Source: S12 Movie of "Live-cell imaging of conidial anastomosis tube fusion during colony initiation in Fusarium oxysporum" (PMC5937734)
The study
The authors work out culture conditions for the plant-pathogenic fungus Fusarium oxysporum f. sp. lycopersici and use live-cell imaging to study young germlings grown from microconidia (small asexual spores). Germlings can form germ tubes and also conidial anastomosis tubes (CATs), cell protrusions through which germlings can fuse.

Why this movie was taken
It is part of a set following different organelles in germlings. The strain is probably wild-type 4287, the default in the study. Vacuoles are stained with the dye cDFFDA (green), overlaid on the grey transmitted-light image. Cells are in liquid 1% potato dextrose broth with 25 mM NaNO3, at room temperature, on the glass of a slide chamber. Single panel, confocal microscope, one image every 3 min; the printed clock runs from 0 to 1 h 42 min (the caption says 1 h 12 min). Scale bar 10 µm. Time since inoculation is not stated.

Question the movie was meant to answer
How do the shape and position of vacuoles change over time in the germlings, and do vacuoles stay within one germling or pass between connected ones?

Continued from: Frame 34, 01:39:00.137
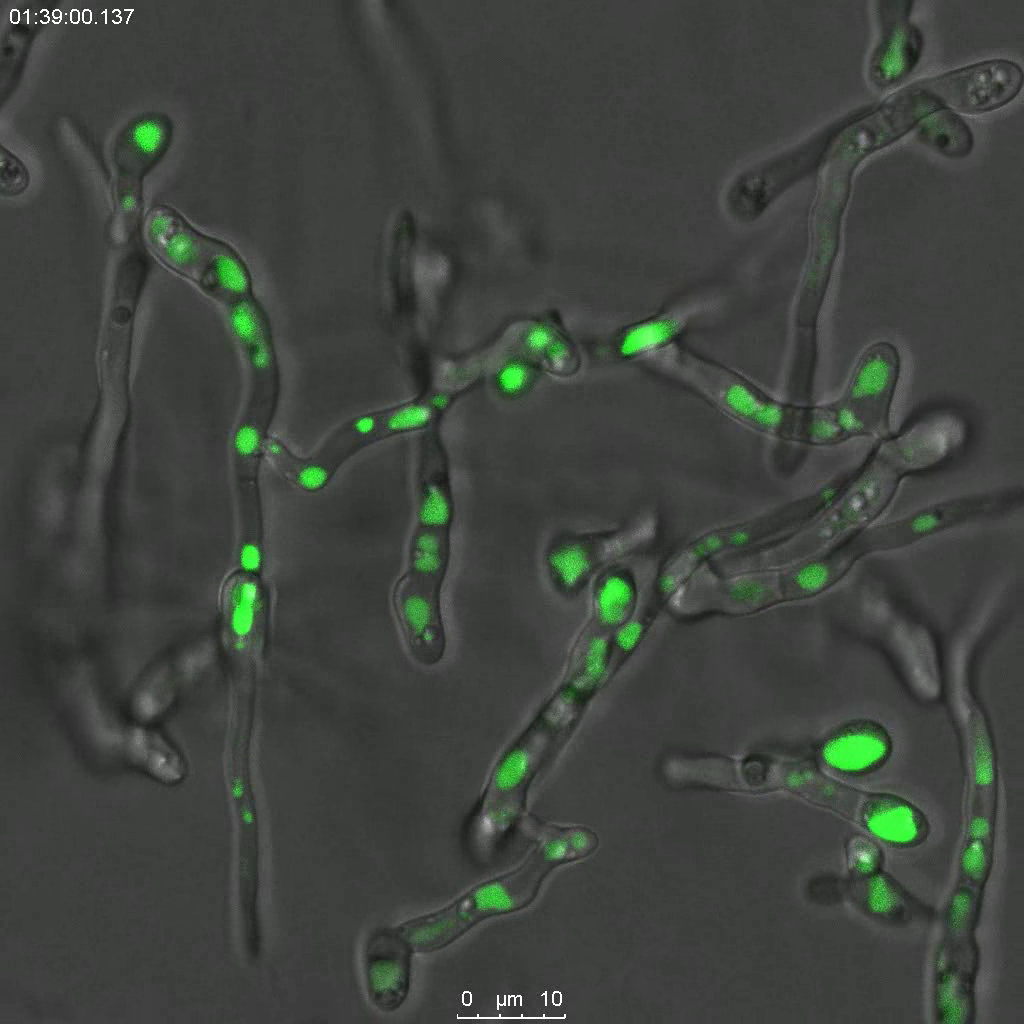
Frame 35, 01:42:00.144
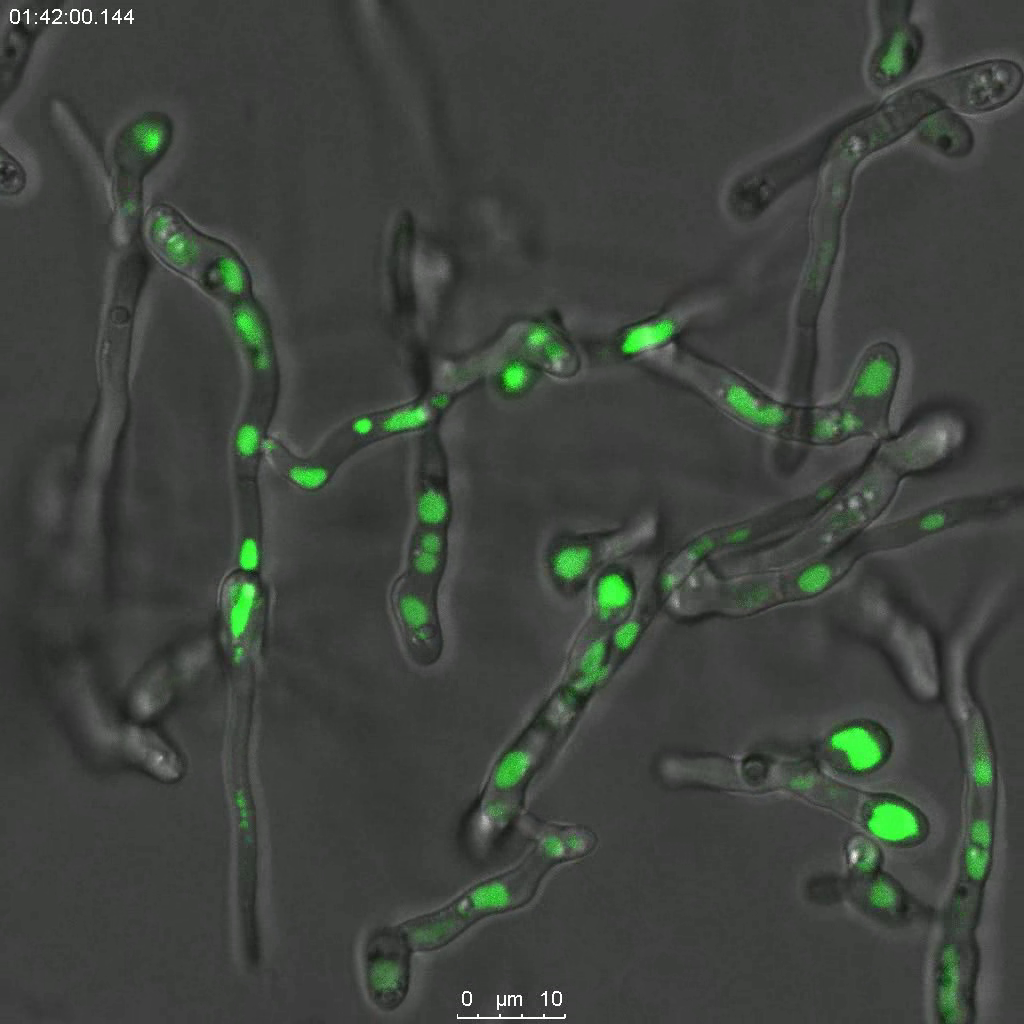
The germlings are still reshaping their vacuoles within three minutes. In the paired bright spores, one smooth oval vacuole becomes deeply indented while its neighbour loses its notch and rounds up. Such soft, reversible moulding suggests a flexible membrane yielding to another organelle, perhaps a nucleus, or to cytoskeletal pull. In the thin tube below the bent germling's spore, the two small vacuoles give way to a closely spaced string of fainter ones, probably by fission or tubule beading, while the tip gains roughly 0.7 µm, close to its earlier rate. The fast tube beside the isolated spore gains about another 2 µm. Elsewhere, the two touching vacuoles in the tube leading to the rounded spore on the right now look like one, possibly by fusion, though a single frame cannot show whether it lasts.

The CAT stays attached. Its large vacuole flattens, and the bent germling's vacuole opposite holds still, but the small vacuole in the CAT tip now lies right at the contact, about half a micrometre from the one opposite. Over the movie, vacuoles remodel constantly within germlings, but none visibly passes between them; this does not rule out a narrow pore or exchange of other contents.

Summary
The germlings run a dynamic vacuole system inside tip-growing tubes. At 0 min, large vacuoles fill most spore bodies and rows of smaller ones occupy the tubes. From 12 to 54 min, vacuoles bead, stretch, join and divide, often within one 3-min step. Some changes persist, such as the splitting of the bent germling's large spore vacuole by 54 min. This is probably driven by the cytoskeleton and by membrane fusion and fission, none of it labelled.

Growing tubes leave their apices largely free of labelled vacuoles. The thin tube below the bent germling's spore extends at about 0.3 µm/min from 54 to 102 min, while small vacuoles advance behind its tip. From 75 to 90 min a tube vacuole appears to slide through the bent germling's neck into the spore, while the spore's basal vacuole fades. An isolated spore germinates by 54 min. The forked germling's tube end swells by 54 min, turns, and touches the bent germling's flank by about 63 min. This probable CAT stays attached until 102 min, even though the forked germling's spore end is displaced. Several other apparent junctions come apart and were overlaps.

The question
The movie answers the question partly. It shows clearly that vacuole shape, number and position change within minutes: 27 and 54 min show altered vacuole rows in the bent and forked germlings, and 84 and 102 min show vacuoles advancing in the thin tube.

It cannot settle passage between germlings. At the best contact, between the forked and bent germlings, a vacuole sits on each side, and from 84 min a small one lies in the CAT tip and reaches the contact by 102 min. None visibly crosses. No open pore is visible, so vacuoles may have stayed put because fusion had not occurred. The forked germling itself has two spore bodies meeting at one junction, with a vacuole lying across it at 33 min; it may be an earlier fusion, but its origin was not filmed. One focal plane, 3-min sampling and a single dye would also miss thin or rapid transfers.

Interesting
1. Some spores lose vacuole signal while others stay bright. The central spore is bright at 27 min, faint at 54 and nearly unlabelled by 84. The bent germling's basal spore vacuole fades from 78 min, as small vacuoles advance in the tube at that end; the paired spores stay bright. Vacuole contents may move into tubes, dye may leak out, or the vacuole may leave the focal plane; low to moderate confidence. Z-stacks with a vacuolar-membrane marker, plus restaining, would test this.

2. The leading vacuole trails by different distances at 84 min: about 13 µm in the thin tube, growing near 0.3 µm/min, but about 6 µm in the tube extending right from the central germling, growing near 0.16 µm/min. The exclusion zone may depend on growth rate, tube age or cytoskeletal organisation. Confidence is low to moderate because focus varies. Tip-marker imaging and microtubule or actin inhibitors would help.

3. The probable CAT meets the bent germling beside a vacuole already there at 54 min, and a small vacuole later settles in the CAT tip opposite it. This may be chance, or vacuoles may be held near contact sites; low confidence. Many contacts should be scored against random positions, with cytoplasmic GFP in one partner to date fusion.

